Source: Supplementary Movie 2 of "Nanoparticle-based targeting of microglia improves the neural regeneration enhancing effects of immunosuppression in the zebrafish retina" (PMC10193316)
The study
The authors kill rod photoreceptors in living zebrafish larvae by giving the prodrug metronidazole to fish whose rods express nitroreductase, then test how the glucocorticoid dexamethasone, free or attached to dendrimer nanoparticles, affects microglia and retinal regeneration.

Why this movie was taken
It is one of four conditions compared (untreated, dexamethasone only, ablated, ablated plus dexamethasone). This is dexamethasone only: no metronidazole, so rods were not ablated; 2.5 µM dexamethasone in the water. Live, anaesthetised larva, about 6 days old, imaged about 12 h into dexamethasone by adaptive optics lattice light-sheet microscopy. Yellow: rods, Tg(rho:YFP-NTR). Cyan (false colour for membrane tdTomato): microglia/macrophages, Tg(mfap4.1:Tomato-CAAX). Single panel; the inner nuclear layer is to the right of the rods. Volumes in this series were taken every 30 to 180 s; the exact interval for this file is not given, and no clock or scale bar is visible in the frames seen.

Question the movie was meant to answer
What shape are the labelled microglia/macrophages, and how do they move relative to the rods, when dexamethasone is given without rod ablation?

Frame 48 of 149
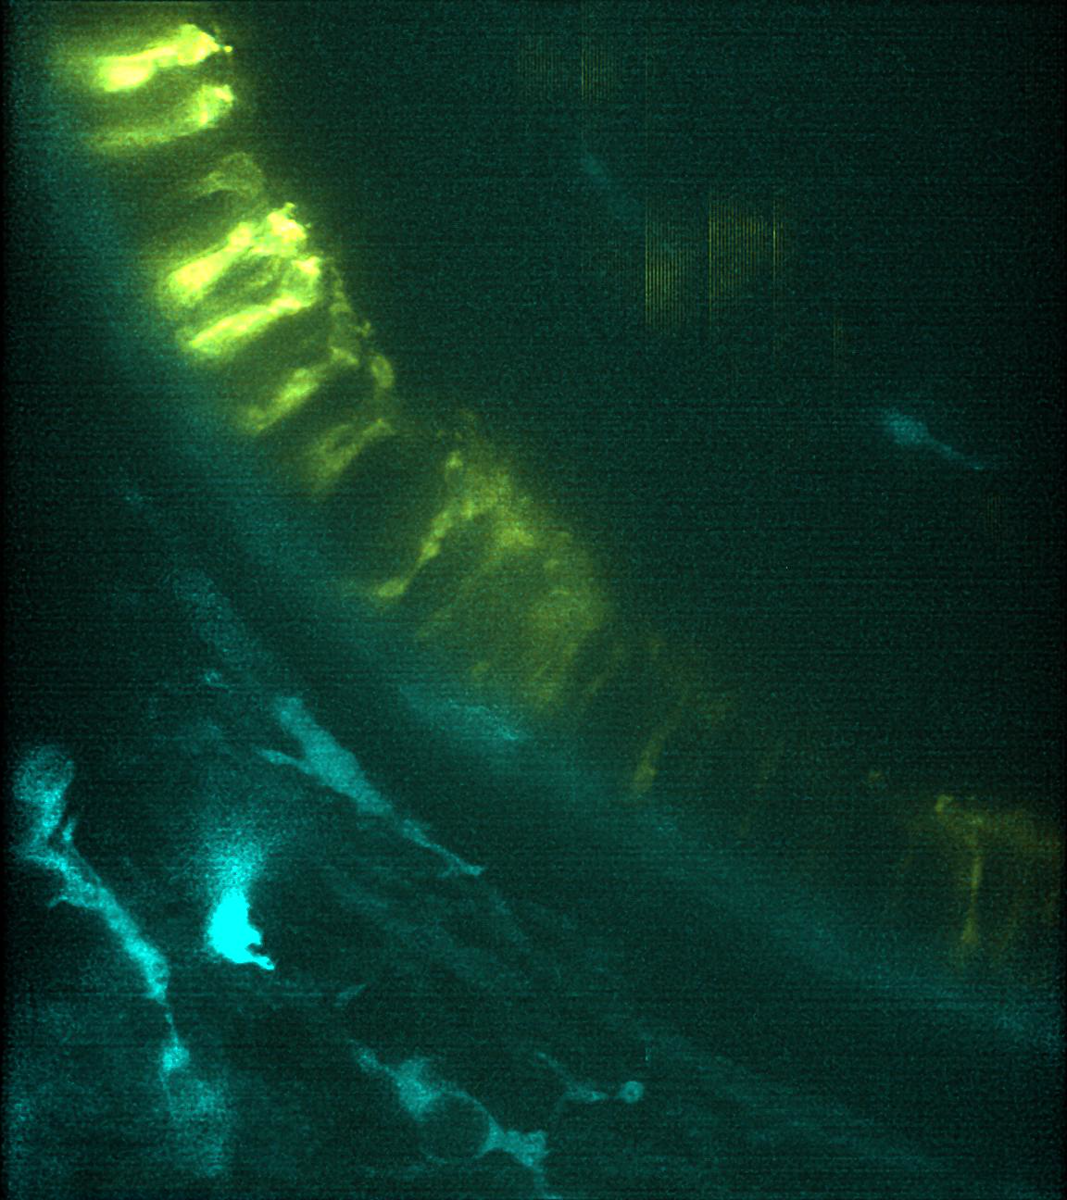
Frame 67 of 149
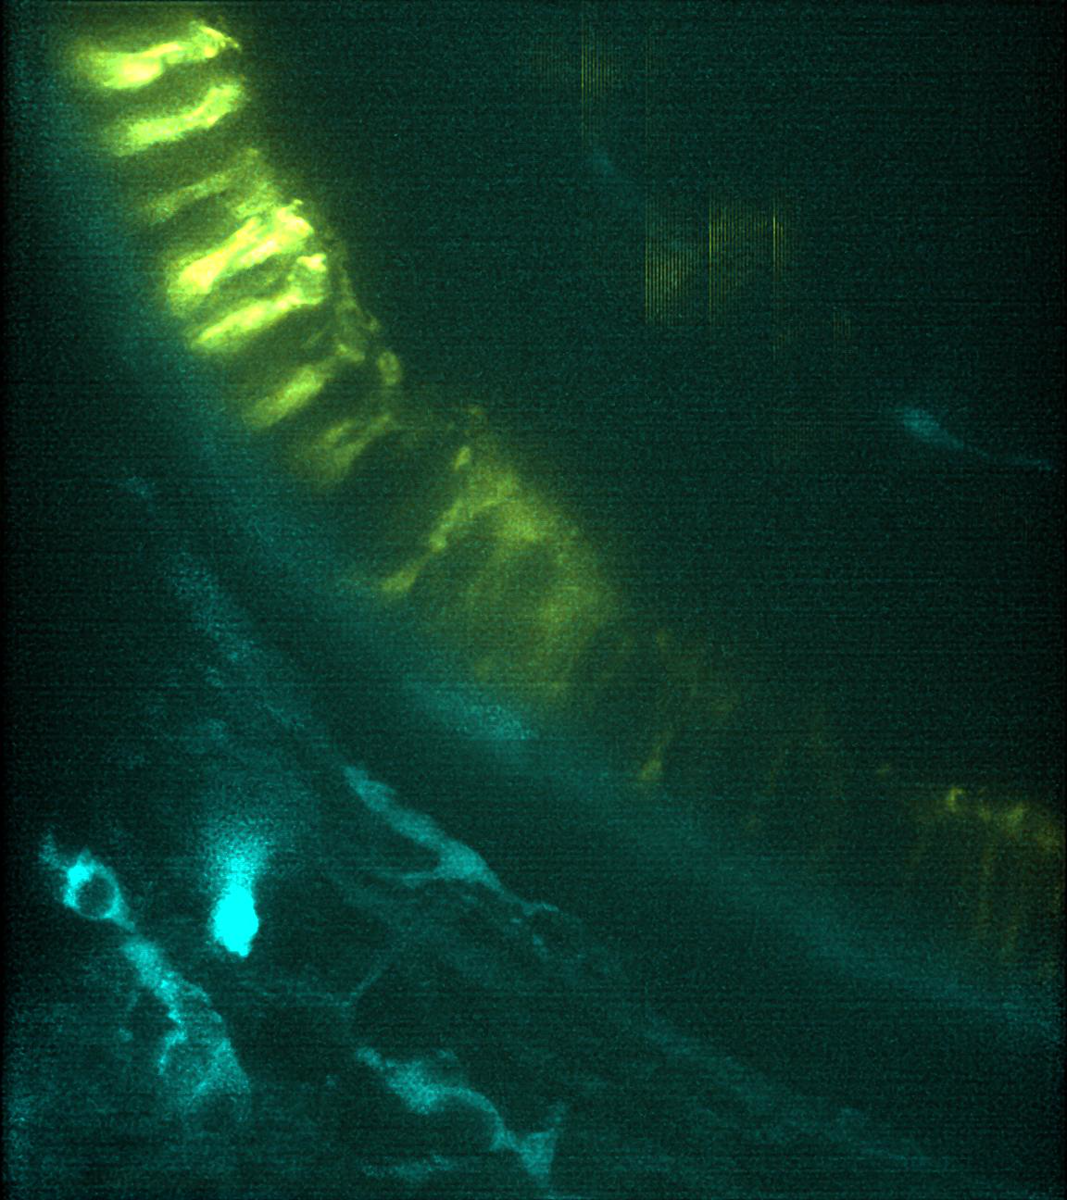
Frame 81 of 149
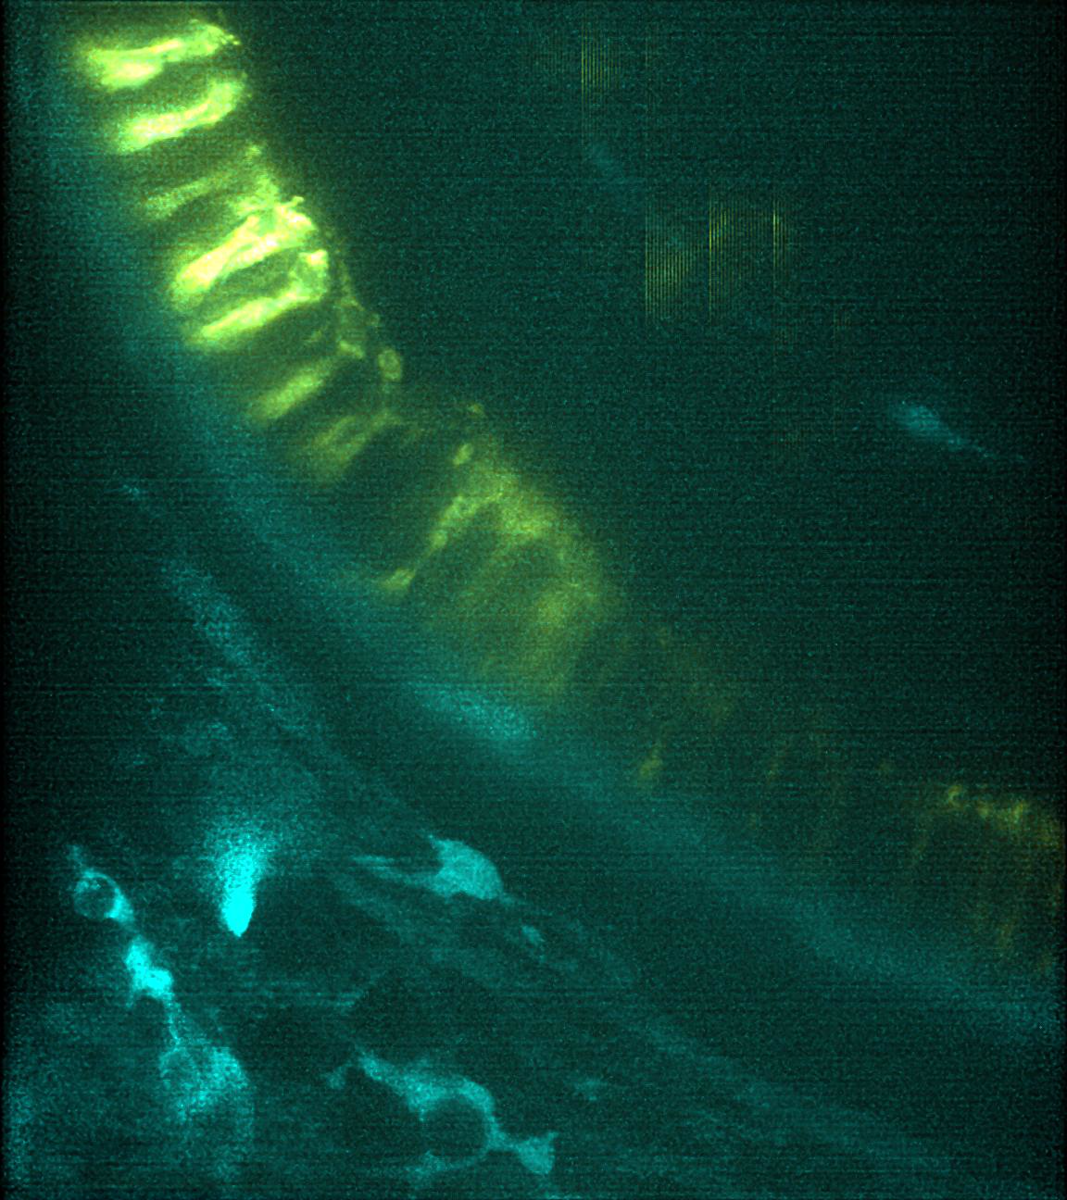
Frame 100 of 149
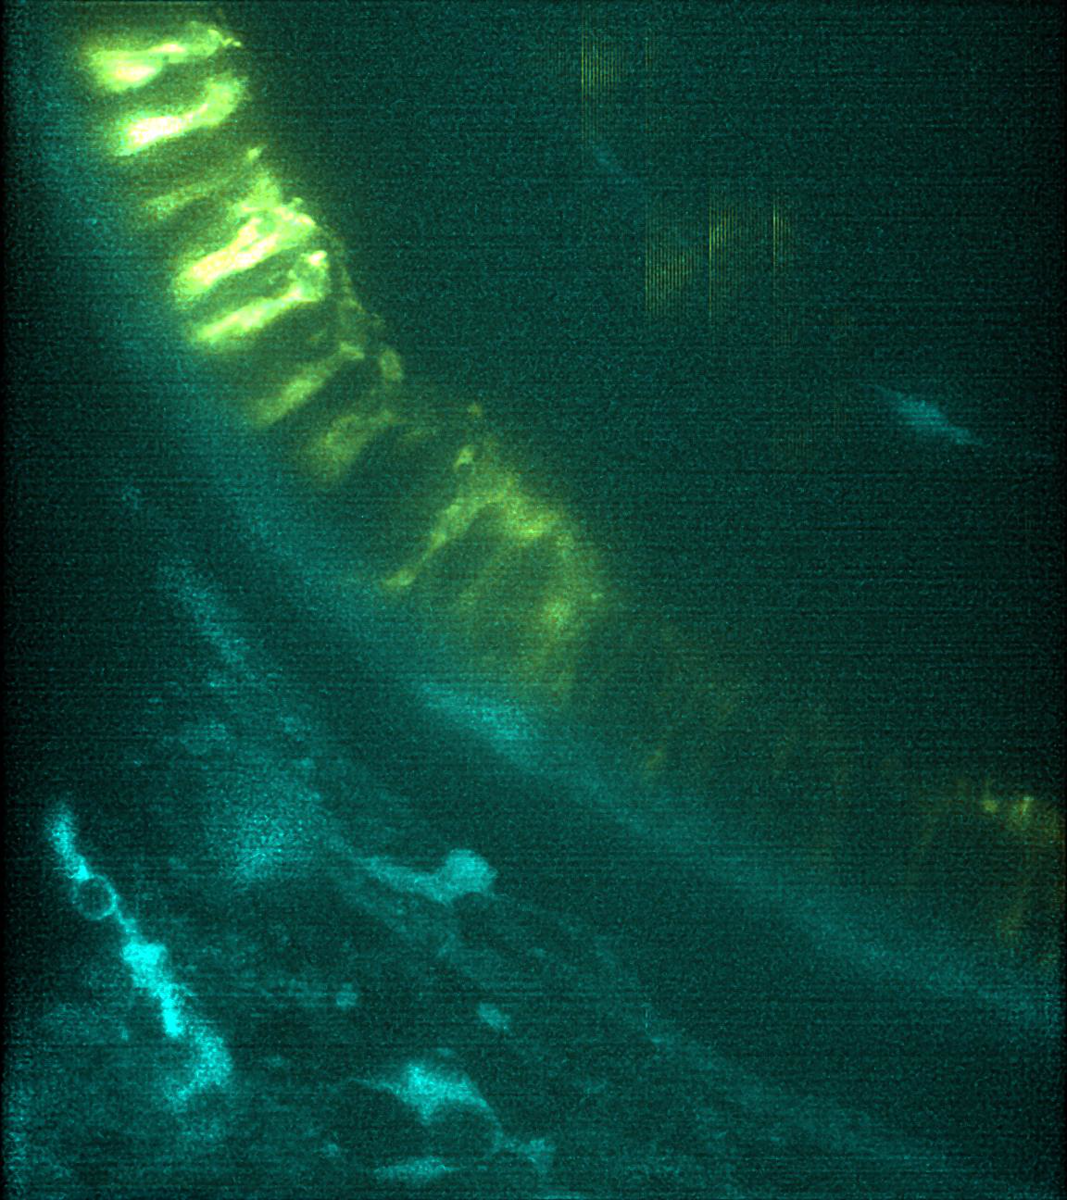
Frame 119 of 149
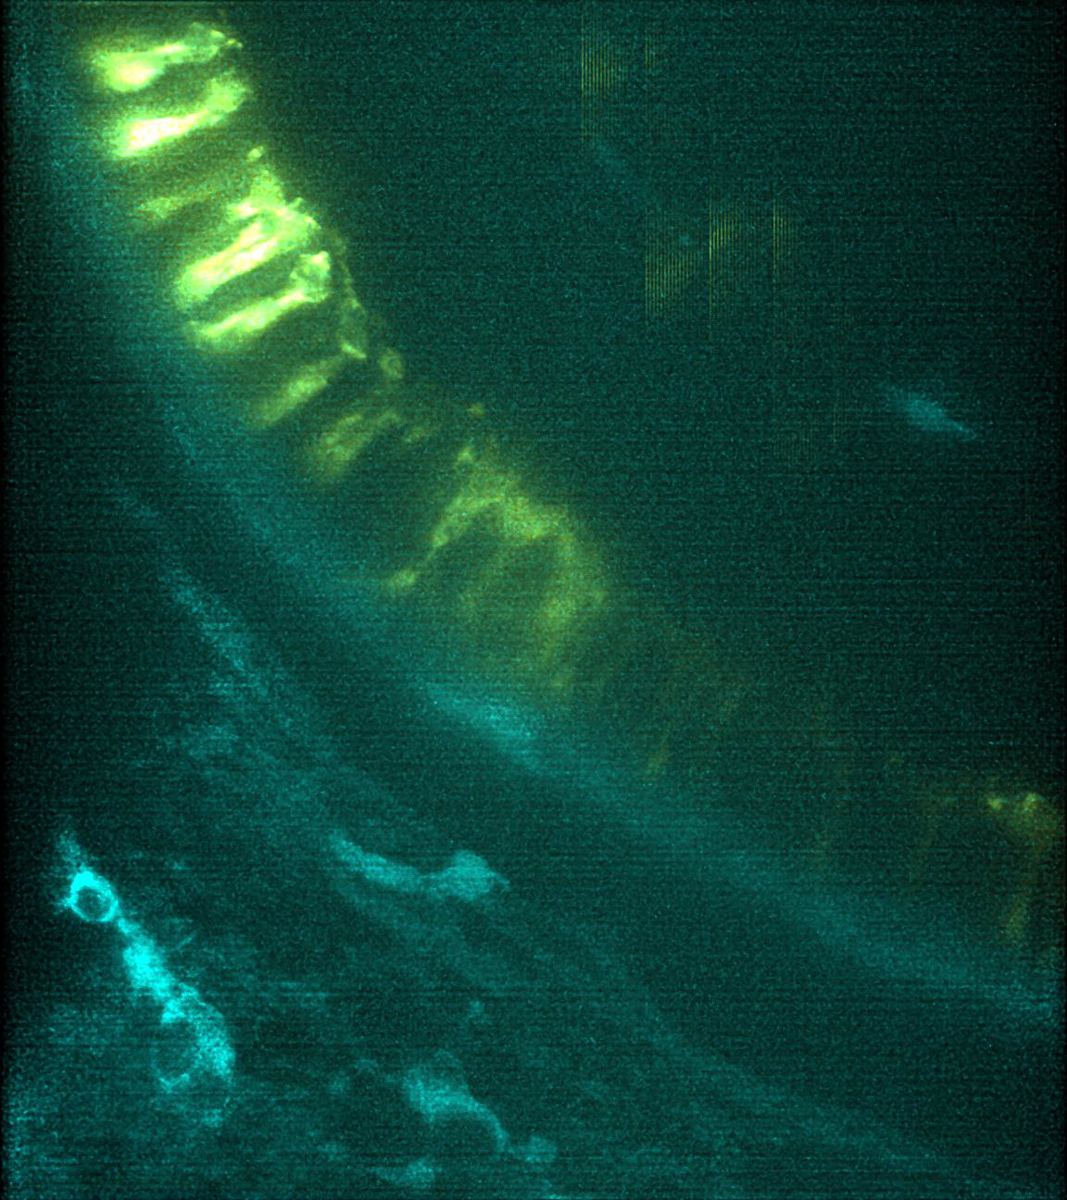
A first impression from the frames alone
A round compartment forms at a ruffled tip, persists for about 90 frames and seems to shrink slowly. Seen: the tip opens into a fork and then a rounded, hazy ruffle at 43–55. By 60 a clear ring sits slightly closer to the cell base. It persists to the end while membrane and cell mass move past it. Each interval shows little change, but by eye the ring is clearly smaller at 138–149 than at 60–77. Known: phagosomes and macropinosomes can shrink as their contents are processed. Inference: this may be one uptake event followed from capture to slow resolution. A wrapped neighbour or a changing optical section is also possible.

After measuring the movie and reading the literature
Immune cell tip forms a long-lived round compartment
One immune cell just outside a zebrafish retina folds in its ruffled tip, and a round, closed-looking compartment appears there and stays near the tip for the last 90 frames of the movie, becoming about one sixth narrower in the one plane shown.

What cannot be tested comes first: this file has one plane or projection and one membrane colour, so sealing, depth, contents and acidity of the compartment are unknown. The claim rests on one event in one cell.

The event itself is clear. The tip of a long-process phagocyte outside the retina forks at frames 41-47, one arm swells into a hazy rounded sheet at 46-56, and at 57-58 it collapses back around an oval dark hole. A clean ring is there by 62. Averages of frames 1-55 show no hole at that place. The ring is then visible to the end, with accepted fits in 82 of 90 frames. Its centre is within about 7 px of its start at the end, having wandered by 10-15 px, while cytoplasm and side branches change around it.

It becomes smaller, but the course is less certain than the first reader said. Median inner diameter is 38 px at 60-69, 33-34 px from 70 to 119 and 31-32 px later, about one sixth less. Several results weaken this. Rim-to-rim distance falls early but is flat after about frame 90. The fitter reads thin walls 2-3 px small, and the wall thins around 70-79, so part of the early step may be bias. Small fits were dropped. An independent contour gave a weaker trend. The rim is faint in part at 80-94 and the interior brightens late, as a change of plane could produce. A neighbouring cell's ring stayed near 64 px in 14 of 15 bins, against a global cause, though late on only an arc of it shows.

The best explanation is uptake at a process tip, a phagosome or very large macropinosome (about 60%, inferred). Unsealed wrapping of an unlabelled neighbour, a vacuole entering the plane, and the cell's own nucleus remain. 'Slow resolution' is not shown, as the ring is still present at frame 149.

The full sequence repeats in 0 of 3 other movies; ring- or bulb-ended processes occur in 2 of 3, both from ablated fish, and none was seen in 16 sampled frames of one untreated cell. No drug effect can be inferred.

The paper does not report it: text and Fig. 1 give shape, speed, displacement and sphericity, and Fig. 1b shows a different cell. Nearest known is tip phagosome formation in zebrafish brain microglia, followed by transport to the cell body. What remains is one ring that stays at the tip, a modest new case of a known process.

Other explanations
1. Unsealed wrapping of an unlabelled neighbour or fixed structure (about 20%). FOR: ring nearly fixed in tissue; a neighbour cell bears constant dark rings. AGAINST: the spot was filled by process or cytoplasm before 57. An unlabelled object cannot be excluded.
2. Vacuole or object entering the optical plane, with section change altering the size (about 10%). FOR: no z, interior brightens late, faint rim at 80-94. AGAINST: appearance coincides with visible folding of the tip; rods do not shift. This is a stronger rival for the size change than for the formation.
3. The phagocyte's own nucleus moving into the process (about 8%). FOR: membrane tdTomato leaves nuclei dark. AGAINST: dark holes at the cell base are present at the same time. No nuclear dye.
4. Fit or display artefact: below 2% for the ring itself; likely a contributor to the size curve (wall-thickness bias 2-3 px, dropped small fits).

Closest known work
Nearest: PMC9674339 (opened, passages). Zebrafish brain microglia, membrane label: phagosomes form at tips of branches averaging 20 um, then are transported to the cell body; about 60% of cups close. Same: tip cup to ring in a live larva. Left as new: only that this ring stays at the tip for 90 frames, in a cell outside the retina (1 of 1).
PMC4553390 (opened, passages): spinal microglia with bulbous, cup-tipped protrusions, phagosome-like structure 10 um. Differs: laser-killed neurons.
PMC8355319 (opened, passages): lattice light-sheet view of ruffles sealing into macropinosomes in cultured macrophages. Differs: culture, PI3K marker.
PMC13250125 (opened, passages): human microglia in zebrafish, engulfed cargo collecting in a gastrosome. Differs: later compartment.
Not opened, search openings only: PMC10820749 (larval retina cups and Muller-to-microglia transfer), PMC9630563 (macropinosome resolution), PMC7612538 (corpse clearance in Drosophila).

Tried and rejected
First two fits failed where bright cytoplasm covers one side; the third fell onto small false circles and exaggerated shrinkage, 36 to 28 px. Final values take the larger of two fits with a 29 px floor, which may bias late values upward. Late wall thickening rejected as a cause of shrinkage; wall thinning at 70-79 NOT rejected for part of the early step. Global drift rejected. Interval from the 6-min stills of Fig. 1b versus frames 25-40 too uncertain to use. No pre-existing hole found at the ring site in frames 1-55.

